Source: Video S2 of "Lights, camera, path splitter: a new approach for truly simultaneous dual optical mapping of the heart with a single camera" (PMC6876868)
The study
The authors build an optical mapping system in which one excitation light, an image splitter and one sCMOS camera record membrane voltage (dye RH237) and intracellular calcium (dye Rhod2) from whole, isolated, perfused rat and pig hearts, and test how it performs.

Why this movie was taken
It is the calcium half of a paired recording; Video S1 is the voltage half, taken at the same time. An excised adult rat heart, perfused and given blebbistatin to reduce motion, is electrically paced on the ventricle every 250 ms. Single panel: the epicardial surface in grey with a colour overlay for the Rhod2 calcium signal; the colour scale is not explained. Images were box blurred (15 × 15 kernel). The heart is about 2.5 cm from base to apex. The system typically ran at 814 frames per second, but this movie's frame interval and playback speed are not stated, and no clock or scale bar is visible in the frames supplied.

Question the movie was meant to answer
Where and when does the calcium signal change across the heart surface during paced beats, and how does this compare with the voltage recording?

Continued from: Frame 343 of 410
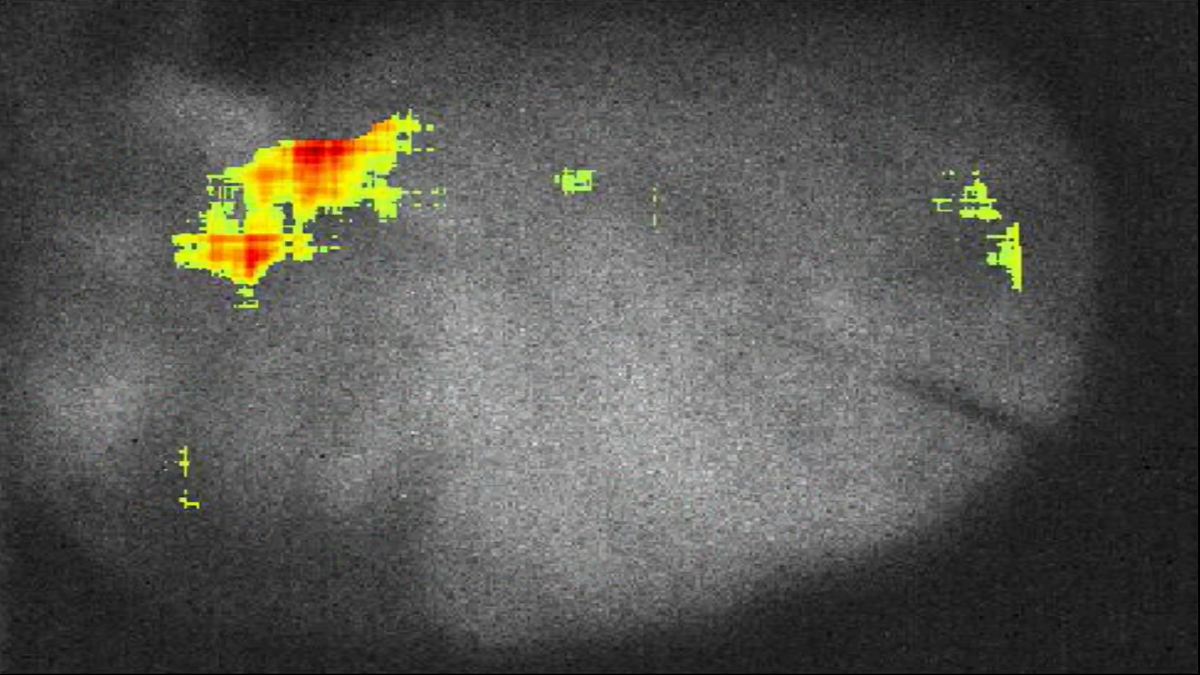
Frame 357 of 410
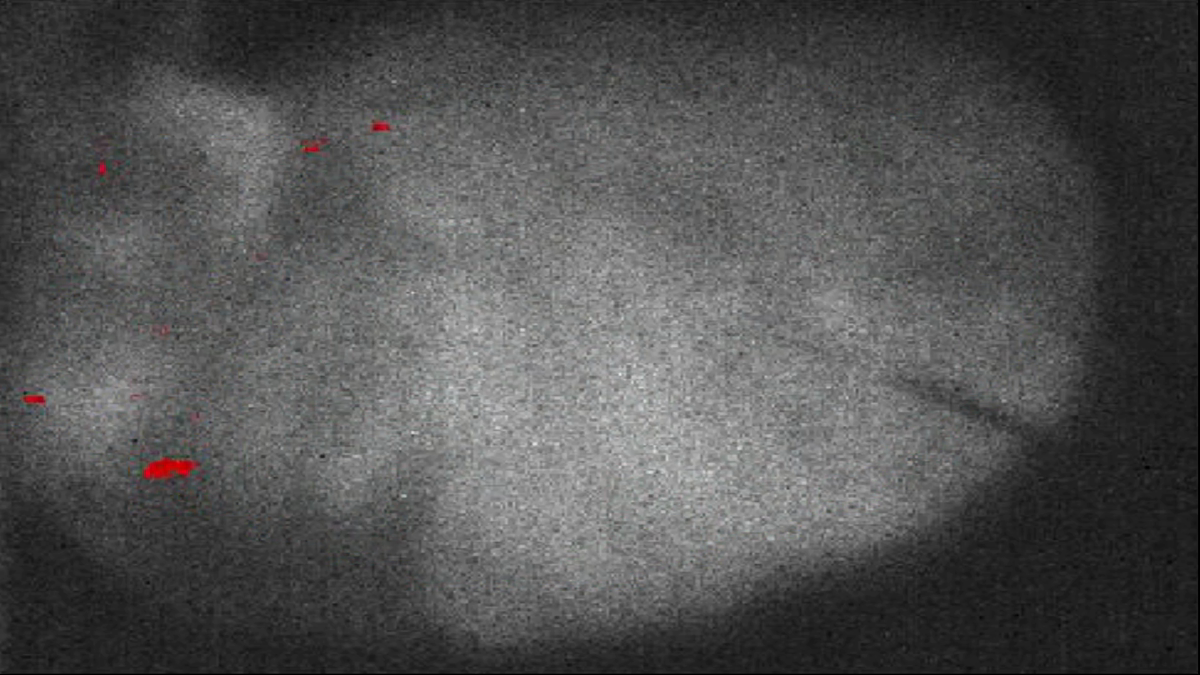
The atria complete one transient after the paced ventricular beat, and the heart enters its quietest phase. About ten frames after the ventricular upstroke began (roughly 65 ms on the earlier estimate), Rhod2 signal fills one atrial side, then extends to the other, where its peak lies three frames later. The lowest displayed rank falls as this happens, so with a fixed cut-off atrial calcium really is highest then. The side and delay repeat, favouring conducted activation, probably retrograde.

The earlier groove patch overlaps tissue that now fires with the atria, so part of it was probably early atrial calcium, and I read too much into it as slow ventricular recovery.

During recovery, ranks even out, signal contracts to a central area beside the groove, then fragments. SERCA and sodium-calcium exchange probably drive the fall. The few remaining specks carry only top ranks, so the maximum barely exceeds the cut-off. The last apical remnant has gone and no ventricular focus appears; the next stimulus is due in about 18 frames.

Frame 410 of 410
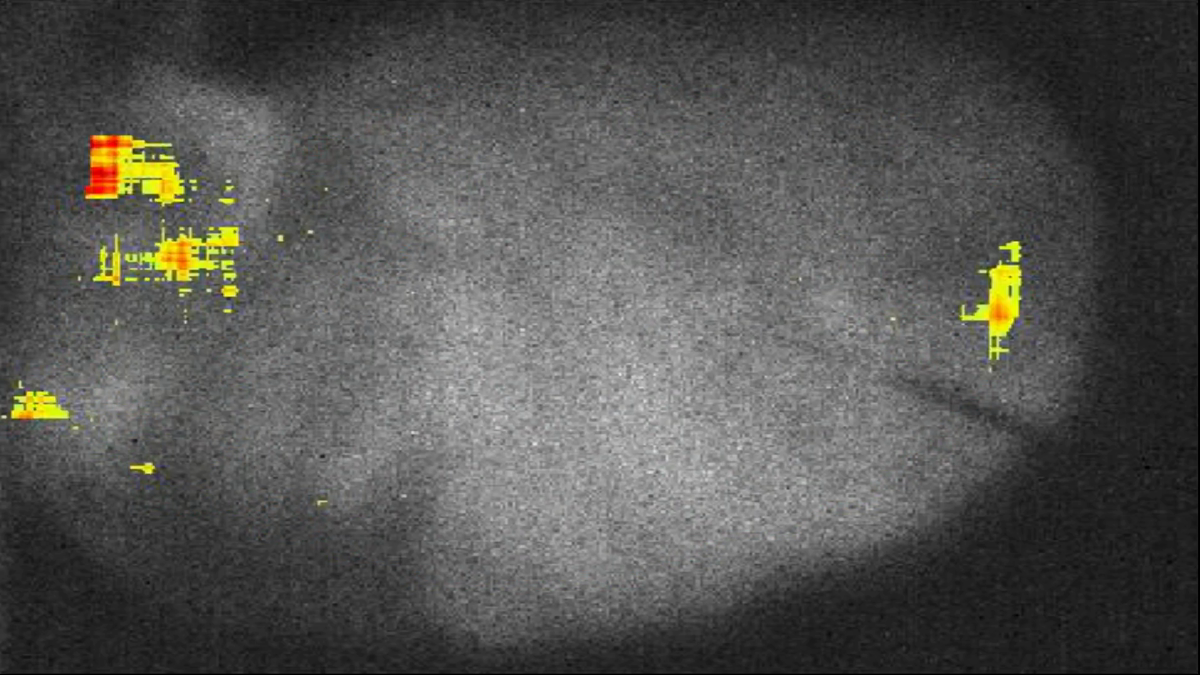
The ventricle fires and clears one more paced transient, and the atria follow it. Rhod2 signal starts about 40 frames after the previous beat as an oblique oval at the centre of the ventricle. Two frames later it covers most of the ventricle, and it reaches basal muscle and the apical flank last. The early region drops out first, and signal lingers at the apical flank and beside the groove. About ten frames after the upstroke (roughly 65 ms), the atrial transient enters on its usual side, its peak crosses to the other within two frames, and it has gone after about ten. This tenth beat keeps the one-to-one coupling.

The whole heart then stays almost blank through late diastole, with the next paced stimulus due in about five frames. In the very last frame, patches appear together in the atria and near the apical tip. They could be local spontaneous calcium release, but one frame cannot show whether they spread. Their straight edges and simultaneous appearance make noise or a filter's end effect more likely.

Frame 1 lies about five frames earlier in the cycle and also shows excess patches, including one near the apex, that are gone in the next frame. Both ends of the recording probably share that cause, so I would not read slow calcium clearance into frame 1.

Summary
A paced stimulus excites ventricular myocytes, and gap junctions pass the action potential on. In each cell, calcium entering through L-type channels triggers sarcoplasmic reticulum release through ryanodine receptors, which Rhod2 reports. SERCA and sodium-calcium exchange then remove the calcium.

Ten ventricular beats start near frames 11, 52, 92, 132, 173, 213, 254, 294, 335 and 375, every 40.4 frames on average. If each stimulus captured, that is about 6.2 ms per frame and 2.5 s in all. Calcium rises first at the centre of the ventricle, beside the tip of a tapering dark line that is probably the pacing electrode. It fills most of the ventricle within 12–15 ms and reaches basal muscle and one apical flank last. The early region usually loses signal first.

An atrial transient follows every beat by 10–11 frames, or about 65 ms. It enters on the same side each time, and its peak crosses the atria in about two frames. No propagated extra beat was seen. Patches between beats mostly look like motion, drift or filtered noise; those in frames 1 and 410 probably come from filtering at the ends of the recording.

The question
The movie answers where calcium rises, and partly when. It rises first at the ventricle's centre, spreads to the margins and base, and then rises separately beyond the atrioventricular groove (frames 11–16, 214–215, 294–298 and 375–388).

The paired voltage movie (Video S1) shows the same ten beats, the same starting point at the electrode tip, the same late base and apical flank, and the same atrial sequence. Its authors describe activation from the centre of the posterior ventricle, followed by retrograde atrial conduction. In both movies the central ventricle crosses the display cut-off within about one frame, and voltage does not appear first. In another rat heart, the calcium peak trailed the voltage upstroke by about 17 ms (PMC3411684), so these overlays cannot give the excitation-to-calcium delay. Calcium and voltage also stay above the cut-off for about the same time, roughly 37 ms. Other paced rat hearts take about 83 ms for voltage and 103 ms for calcium to recover by 90% (PMC13608525). The overlays therefore map activation order, not durations or amplitudes. Colours are rescaled in each frame, the cut-off is probably not one fixed level, and the grey background is a still image, so motion cannot be checked.

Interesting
1. The atria follow the ventricles one-to-one in both signals. Retrograde conduction through the atrioventricular node is the likely cause and is the authors' reading. I am confident of the repeated delay and fairly confident of the cause; only a sinus rhythm matched almost exactly to the pacing would mimic it. Changing the pacing rate, or blocking the node with adenosine while recording atrial electrograms, would test it.

2. Recovery varies by region. The early region usually fades first, and the apical flank late. Activation order probably explains most of this, with local SERCA activity or action potential duration adding to it. My confidence is low to moderate. Unfiltered Rhod2 traces, aligned to local RH237 upstrokes and repeated from another pacing site, would test it.

3. Calcium-overlay patches in the atria between beats fade through the recording, from covering most of a sampled atrial area in the first beats to almost none in the last. In the voltage movie they grow over the same period. Opposite trends in two simultaneous signals argue against a real settling of atrial calcium and favour baseline drift or bleaching. Raw traces with drift removed, or ratiometric imaging, would settle it.

